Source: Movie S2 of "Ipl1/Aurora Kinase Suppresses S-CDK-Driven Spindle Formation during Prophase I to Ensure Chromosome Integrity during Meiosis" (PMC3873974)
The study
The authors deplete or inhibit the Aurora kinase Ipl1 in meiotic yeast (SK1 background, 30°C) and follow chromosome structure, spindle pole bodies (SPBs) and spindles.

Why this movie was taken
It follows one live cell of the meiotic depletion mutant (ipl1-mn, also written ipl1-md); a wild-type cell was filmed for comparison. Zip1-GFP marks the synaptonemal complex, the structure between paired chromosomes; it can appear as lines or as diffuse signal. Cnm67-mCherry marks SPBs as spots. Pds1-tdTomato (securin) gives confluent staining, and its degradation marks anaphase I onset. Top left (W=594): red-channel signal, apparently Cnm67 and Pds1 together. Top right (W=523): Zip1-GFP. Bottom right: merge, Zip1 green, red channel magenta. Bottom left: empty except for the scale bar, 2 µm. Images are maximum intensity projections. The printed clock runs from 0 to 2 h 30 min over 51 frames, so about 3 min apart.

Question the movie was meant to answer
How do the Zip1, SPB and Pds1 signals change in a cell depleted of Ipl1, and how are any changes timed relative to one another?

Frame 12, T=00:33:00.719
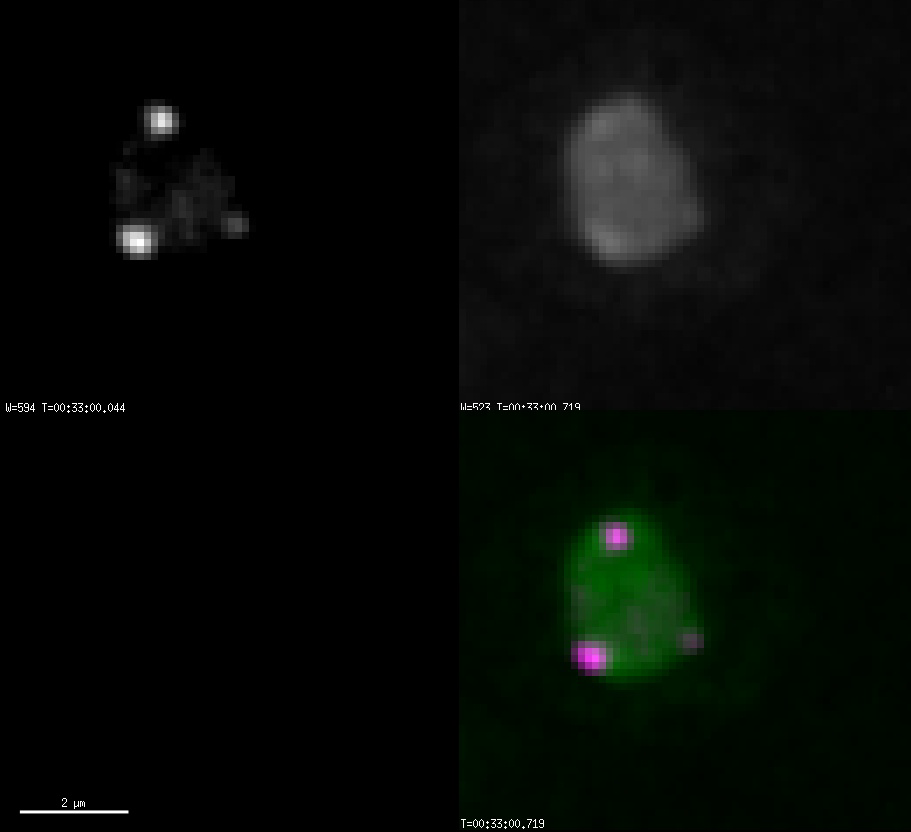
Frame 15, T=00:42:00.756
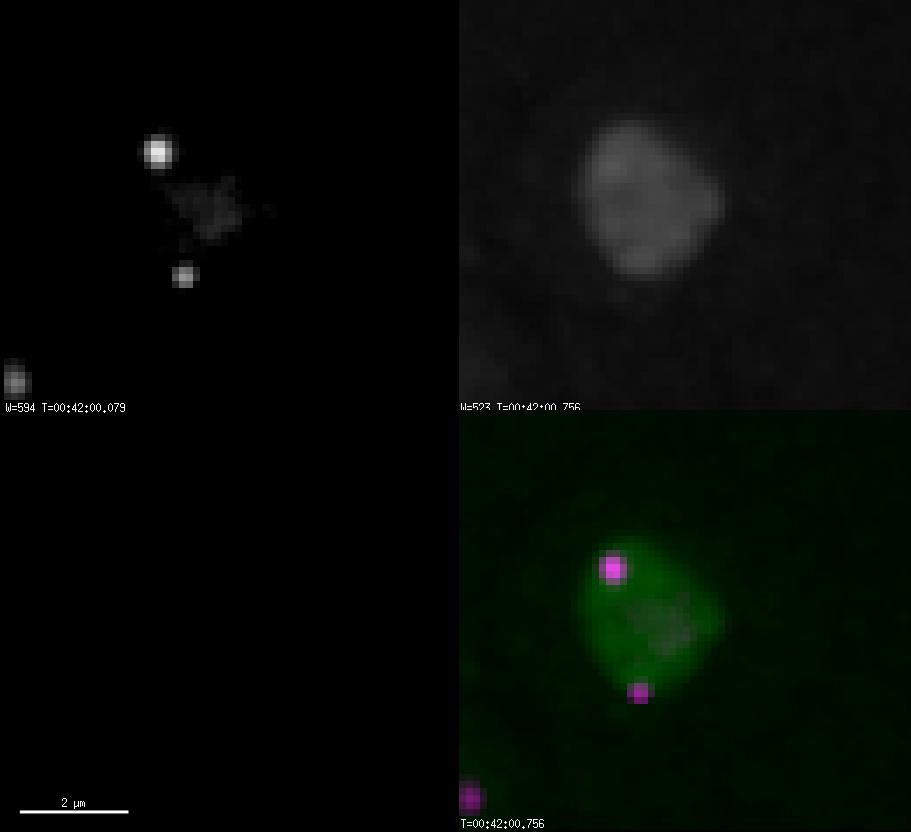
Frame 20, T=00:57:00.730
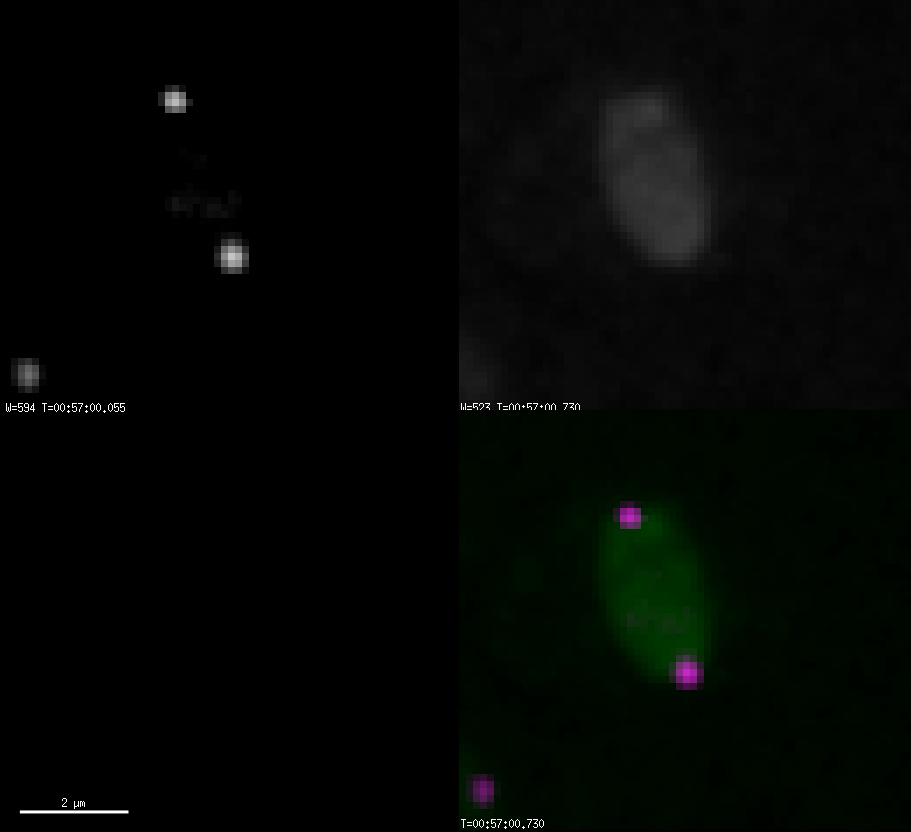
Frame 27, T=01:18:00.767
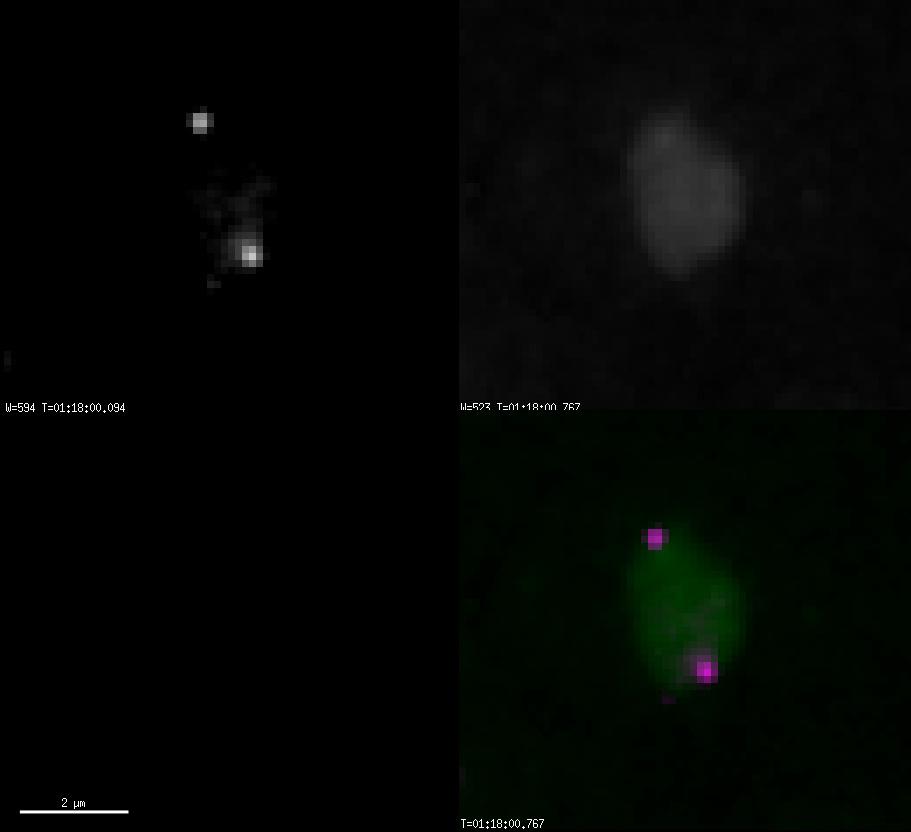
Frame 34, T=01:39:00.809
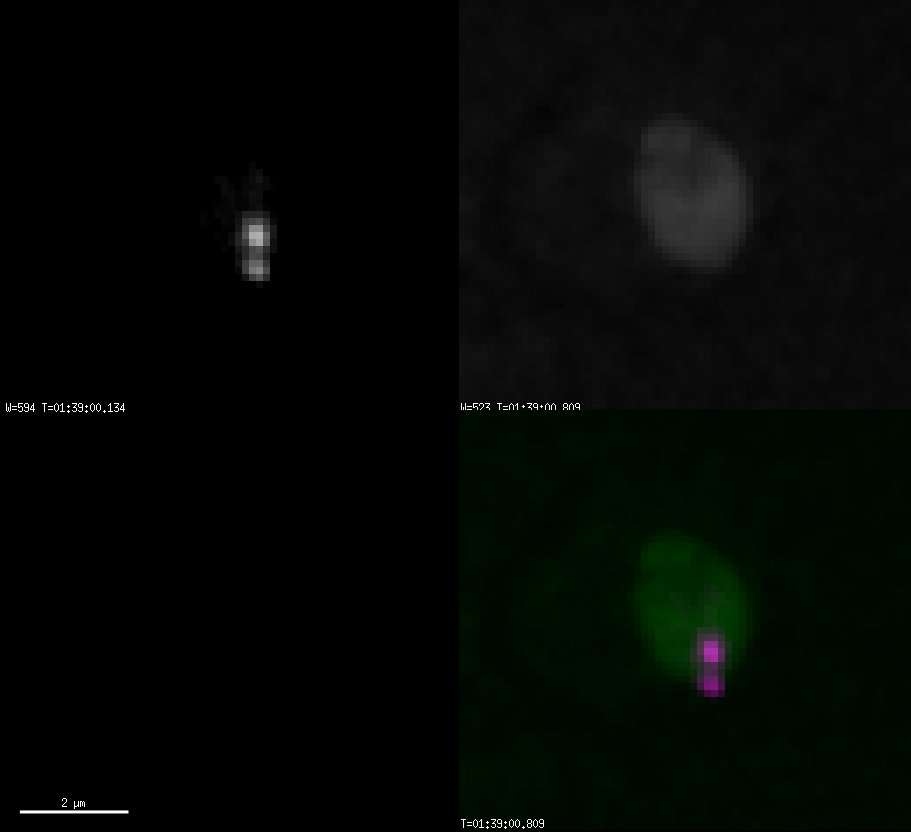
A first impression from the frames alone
A persistent third focus coexists with two SPBs. Frames: a small focus recurs from 33 to 144 min and shares the nucleus with both bright SPB spots at 33, 45, 66 and 75-87 min. It is visible when the Pds1 haze is nearly absent (72 and 93 min). At 18 min a faint point on the flank may be an earlier sighting. Inference: a Cnm67 fragment, a detached outer plaque, or an extra SPB-like body. Cnm67 belongs to the outer plaque, so a detached plaque is plausible. The background does not describe it.

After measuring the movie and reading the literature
An extra spindle-pole spot in Aurora-depleted meiotic yeast
In one filmed yeast cell depleted of the Aurora kinase Ipl1, a third, dimmer red spot appears on the nuclear edge in addition to the two spindle poles around and after securin destruction; it may be an extra or incomplete spindle pole, a kind of defect already associated with Ipl1 loss, but its identity and cause are untested.

The tests that would identify this spot cannot be run: there is no second SPB marker, Cnm67 and Pds1 share a channel, and there is one mutant cell. One test came out weak. A single detector applied to both movies in the two-SPB stage found an isolated third spot in 7 of 28 mutant frames and 4 of 39 wild-type frames, with no linked run in either. Any one sighting is therefore poor evidence.

What remains is narrower but real. Budding yeast should show two spindle pole bodies (SPBs) in meiosis I. In this cell a third compact red spot is clearly separate from two bright SPBs at 33, 39, 45 and 81 min. Inspection of the wild-type hits displayed shows background, not comparable spots. Later, with a permissive threshold, the mutant spot links through 10 consecutive frames (114-141 min), against at most 2 in wild type; with a stricter threshold the runs are 4 and 2. It lies within about 0.2 µm of the nuclear edge at all 25 positions measured.

Two corrections narrow the first reader's title. The spot is intermittent, so that one object lasts from 33 to 144 min is inferred. And for most of 90-141 min the upper SPB is absent or a trace, so the longest run shows one bright SPB plus the spot.

The wild-type cell gains dim companions, then four foci, about 36 min after Pds1 loss, as normal for meiosis II. The mutant spot overlaps these in relative brightness, but at 33 min it is already about 1.9 µm from the nearer SPB, which argues against ordinary duplication for meiosis II. An early or one-sided duplication, an SPB fragment and a Pds1 aggregate are not excluded.

My best reading, at about even odds, is an extra or incomplete SPB. That Ipl1 loss caused it is untested: one mutant and one wild-type cell. The first reader's SPB-like-body option is therefore plausible; the detached-plaque option cannot be separated from it.

The paper prints the spot without comment in Fig. 1B, in the +3 and +15 min panels. It also reports multipolar spindles and a 'Multiple SPB' class in Ipl1-depleted arrested cells. The cited paper on SPB cohesion could not be opened. What is new is only one unarrested cell seen with an SPB-marker channel. Counting Cnm67 foci with Spc42 and tubulin in many cells of both strains would decide.

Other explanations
1. Early or one-sided meiosis II SPB duplication (about 17%). For: clear from +3 min on the authors' clock, and beside an SPB in frames 28-36, as wild-type companions are. Against: about 1.9 µm from the nearer SPB already at +3 min; the wild-type cell took about 36 min; four foci never seen.
2. SPB fragment or detached outer plaque (about 15%). For: dim. Against: no splitting event seen. Not separable from a small SPB with one marker.
3. Pds1 aggregate or other red body (about 10%). For: same channel, and Pds1 haze makes blobs of similar strength in several frames. Against: edge position and 10-frame persistence.
4. An SPB imaged twice in a z-stack, two or more unrelated transient bodies, neighbour or noise (about 8%). For: gaps break identity, and frames 39-48 lack a bright second SPB. Against: the companion is already present at frame 28 with both SPBs, movement is continuous, the neighbour is separately visible.
Unsettled: the dim pole at 3-12 min may itself be the third body, with the bright spot an unseparated pair. Fitted volumes (4,500-6,200 in frames 2-5, 2,700-4,000 per spot in frames 6-9) fit, but clipping, haze and a threefold swing between frames 9 and 10 (3932 to 1363) prevent a decision; raw integrals (about 2,700-3,000, capped by clipping) do not show a doubled spot.

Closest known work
Nearest opened: PMC3873974 (the source). Same: Ipl1-depleted meiotic cells with more than two poles/SPB-like foci. Different: there it is scored by tubulin in ndt80 or dmc1 arrested cells; left as new is one unarrested cell with a Cnm67-channel spot around Pds1 loss. 
PMC3166035 (Shirk 2011, Ipl1 and SPB cohesion): tried, not in the open collection; title seen in a check. From memory it reports SPB overduplication after loss of cohesion, probably the same phenomenon; not checked. 
PMC5733479 (opened): review, Ipl1 prevents spindle assembly in prophase; no extra focus in passages read. 
PMC5266553 (opened): Cdc14 and normal SPB reduplication between divisions; no Ipl1 case in passages read. 
PMC5981266 (opened): SPB duplication review; no free focus of this kind in passages read.

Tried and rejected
Automatic single-frame detection as proof: came out weak (7/28 against 4/39). Noise or compression away from the nucleus: none found beyond the neighbour and frame-1 haze. The lost upper SPB as the focus: unlikely, as the companion coexists with it at frame 28. 18 min as a first sighting: detected, but in strong haze; not relied on. Frame 49 as proof of three foci: withdrawn as too weak. Early bright spot as an unseparated pair: undecided.

